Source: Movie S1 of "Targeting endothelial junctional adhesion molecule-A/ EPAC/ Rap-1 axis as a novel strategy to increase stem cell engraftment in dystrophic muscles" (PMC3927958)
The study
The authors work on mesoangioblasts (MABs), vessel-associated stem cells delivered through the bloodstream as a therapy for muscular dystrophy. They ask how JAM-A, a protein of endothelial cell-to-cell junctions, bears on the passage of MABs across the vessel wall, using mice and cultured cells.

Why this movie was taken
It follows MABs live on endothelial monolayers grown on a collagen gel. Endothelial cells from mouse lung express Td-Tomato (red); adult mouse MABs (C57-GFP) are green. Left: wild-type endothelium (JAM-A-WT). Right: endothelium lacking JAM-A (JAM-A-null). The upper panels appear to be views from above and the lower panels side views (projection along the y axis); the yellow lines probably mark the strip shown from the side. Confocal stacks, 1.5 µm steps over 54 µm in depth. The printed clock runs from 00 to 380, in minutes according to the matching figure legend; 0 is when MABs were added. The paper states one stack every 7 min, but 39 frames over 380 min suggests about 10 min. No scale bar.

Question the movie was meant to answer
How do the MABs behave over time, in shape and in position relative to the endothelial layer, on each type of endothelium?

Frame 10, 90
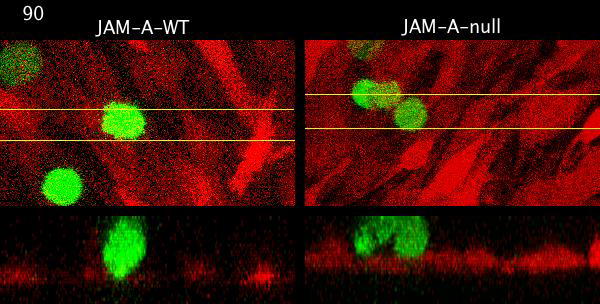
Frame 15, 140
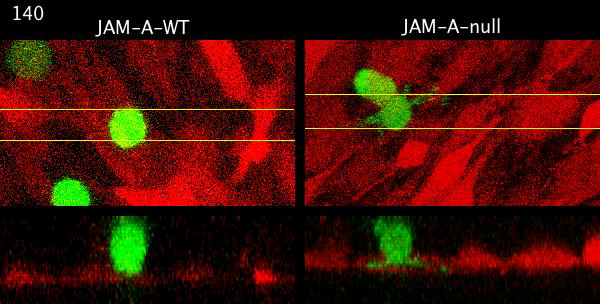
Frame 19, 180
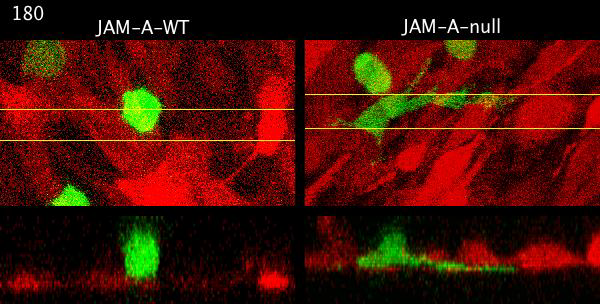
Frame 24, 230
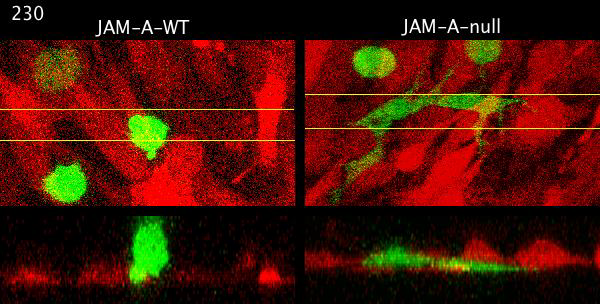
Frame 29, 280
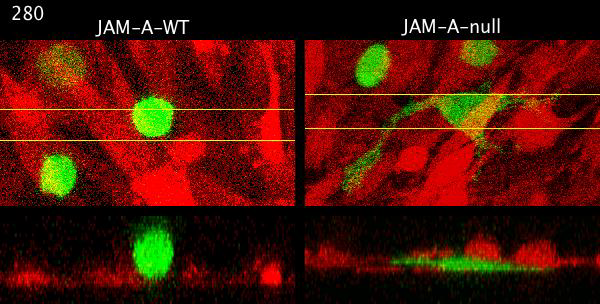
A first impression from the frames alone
On wild-type endothelium, entry is started and repeatedly reversed rather than never attempted. Seen: the base tapers at 150 min, the cell takes a two-lobed, waisted shape with one lobe in the Td-Tomato layer at 160, then lifts and gathers apically at 170-180. Short feet return at 190 and 220-230. Inference: JAM-A may act on whether a foothold is kept, through junction resealing or poor anchorage, rather than on whether the cell probes. The waist could mark squeezing at a resisting border, or could be an ordinary amoeboid shape. Only one cell shows this, and the faint wild-type layer makes depth uncertain.

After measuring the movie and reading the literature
Stem cell dips into normal vessel lining, withdraws
On a normal vessel-lining sheet, the one stem cell that could be followed in depth was not passive: its base dipped into the sheet in up to three episodes without ever being seen to pass through it, and it ended up rounded on top again.

What cannot be tested comes first. Whether JAM-A controls the keeping of a foothold needs many cells on both genotypes, a junction marker and rescue. This movie offers one wild-type MAB measurable in depth (of 3 in view) and one clearly crossing null MAB. Neither other movie has MABs on wild type. Another null MAB stays compact and rounded from 190 to about 310 min, so the genotype contrast is thin even here. 

What is seen: the paper says MABs on wild-type endothelium stay spherical and do not cross, yet this cell changes shape. Feet and lobes are plain from above at 160, 210, 220 and 230. Against the centre of the red layer, which cancels stage shift, its base dips into the layer at 90-100, 150-160 and 190-270 min and is back on top by 330. 

What counts against the first reader: the side panel shows only the strip between the yellow lines, and at 170-180 about half the cell, including the small lobe at 170, lies outside it. The reversal after 160 was therefore not measured, and the second and third dips may be one. Two of up to three dips have a measured return. The last lasts about 80 min, so not every foot is brief. In 0 of 31 frames does green pass the lower edge of the layer, while the same measure finds the null breach. 'Entry started' is too strong; 'indented or probed' fits. 

I looked for independent evidence in the endothelial channel. Dark spots occur within the cell at 160/170 and 230 and are gone at 180 and 240. At 170 and 230 they exceed all dips outside MABs, at 160 they do not. But dips under MABs exceed outside in 9 of 28 frames, including 300 and 340, where no foot was identified, and red is often somewhat lower under MAB bodies. They are weak support, found after the fact. 

The best reading, about 55%, is probing and indentation with later withdrawal; settling plus shape change is the main rival, about 35%. The authors picture part of it: Fig 5A shows the 210-min process and Fig S5G draws the base sunk into the layer. Transient probing of endothelium is known for melanoma cells and leukocytes. What is left as new is one wild-type-sheet MAB that dips and returns. Resealing, anchorage and a role for JAM-A are inference. Foot lifetimes from full z-stacks, in many cells on both genotypes with a junction reporter, would decide it.

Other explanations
1. Amoeboid shape change and settling on top, apparent depth coming from blur, saturation and strip cropping: about 35%. For: no pixels below the layer; cropping proven at 170-180; other wild-type MABs become angular too. Against: depth-corrected dips at 150-160 and 220-230, and the authors' own section at 210. 
2. True partial penetration with a pore that reseals: about 10%. For: red in the projection falls by about half at 170 and 230. Against: no green beneath; indentation gives the same signal; the dips are not specific to feet. 
3. Dark spots are shadow, overlap with dim endothelium, or endothelial movement: open, and concerns the added evidence rather than the dips. For: 9 of 28 frames have in-MAB dips above outside, two of them (300, 340) with no foot identified; red under the bottom-left MAB is 0.70-0.95 of its surround for the first 17 frames and under the central MAB 0.68-0.94 in many later frames. Against: 1.01-1.09 under the central body at 120-150, and at 240 the red is back with the MAB still overhead. 
4. Poor anchorage rather than resealing: cannot be separated. Fig S5A has adult MABs adhering more to wild-type endothelium, against weak overall adhesion.

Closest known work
Nearest opened: PMC4266671, uveal melanoma cells on endothelium over hydrogel extend protrusions that transiently probe the surface and the space under the monolayer before intercalating. Same: a large non-leukocyte cell with transient probing. Differs: those cells go on to enter, and JAM-A is not tested. 
PMC8039384 (review, opened): leukocytes protrude and retract podosome-like structures that indent endothelium. Same class of behaviour; different cell. 
PMC3927958 (source, opened): same cell, foot pictured, called spherical. 
PMC8218694 (abstract only): melanoma cells with stabilised microtubules make no stable sub-endothelial pseudopodia. 
Carman 2007, PMC2094044: could not be opened; known only as a reference in the review. 
Left as new: only that 1 wild-type-sheet MAB dips and returns, in a movie whose text calls such cells spherical.

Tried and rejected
170 as a measured lift: rejected, the lobe is outside the strip. Dark spots as proof of indentation: withdrawn to weak support, since the single-frame scan was not specific and in-MAB dips also exceed outside at 300 and 340 with no foot identified. Dark patches at 100 and 180 as feet: not accepted; 180 falls on a dark strip and 100 was already dim (0.70-0.80) before. 'Short-lived' for all feet: withdrawn, the last dip lasts about 80 min. Lobe retraction on null before entry: lobes at 40-60 min are visible but cannot be told from a second overlapping MAB. Waist as squeezing through a border: no junction marker. Repeated frames: none apparent.

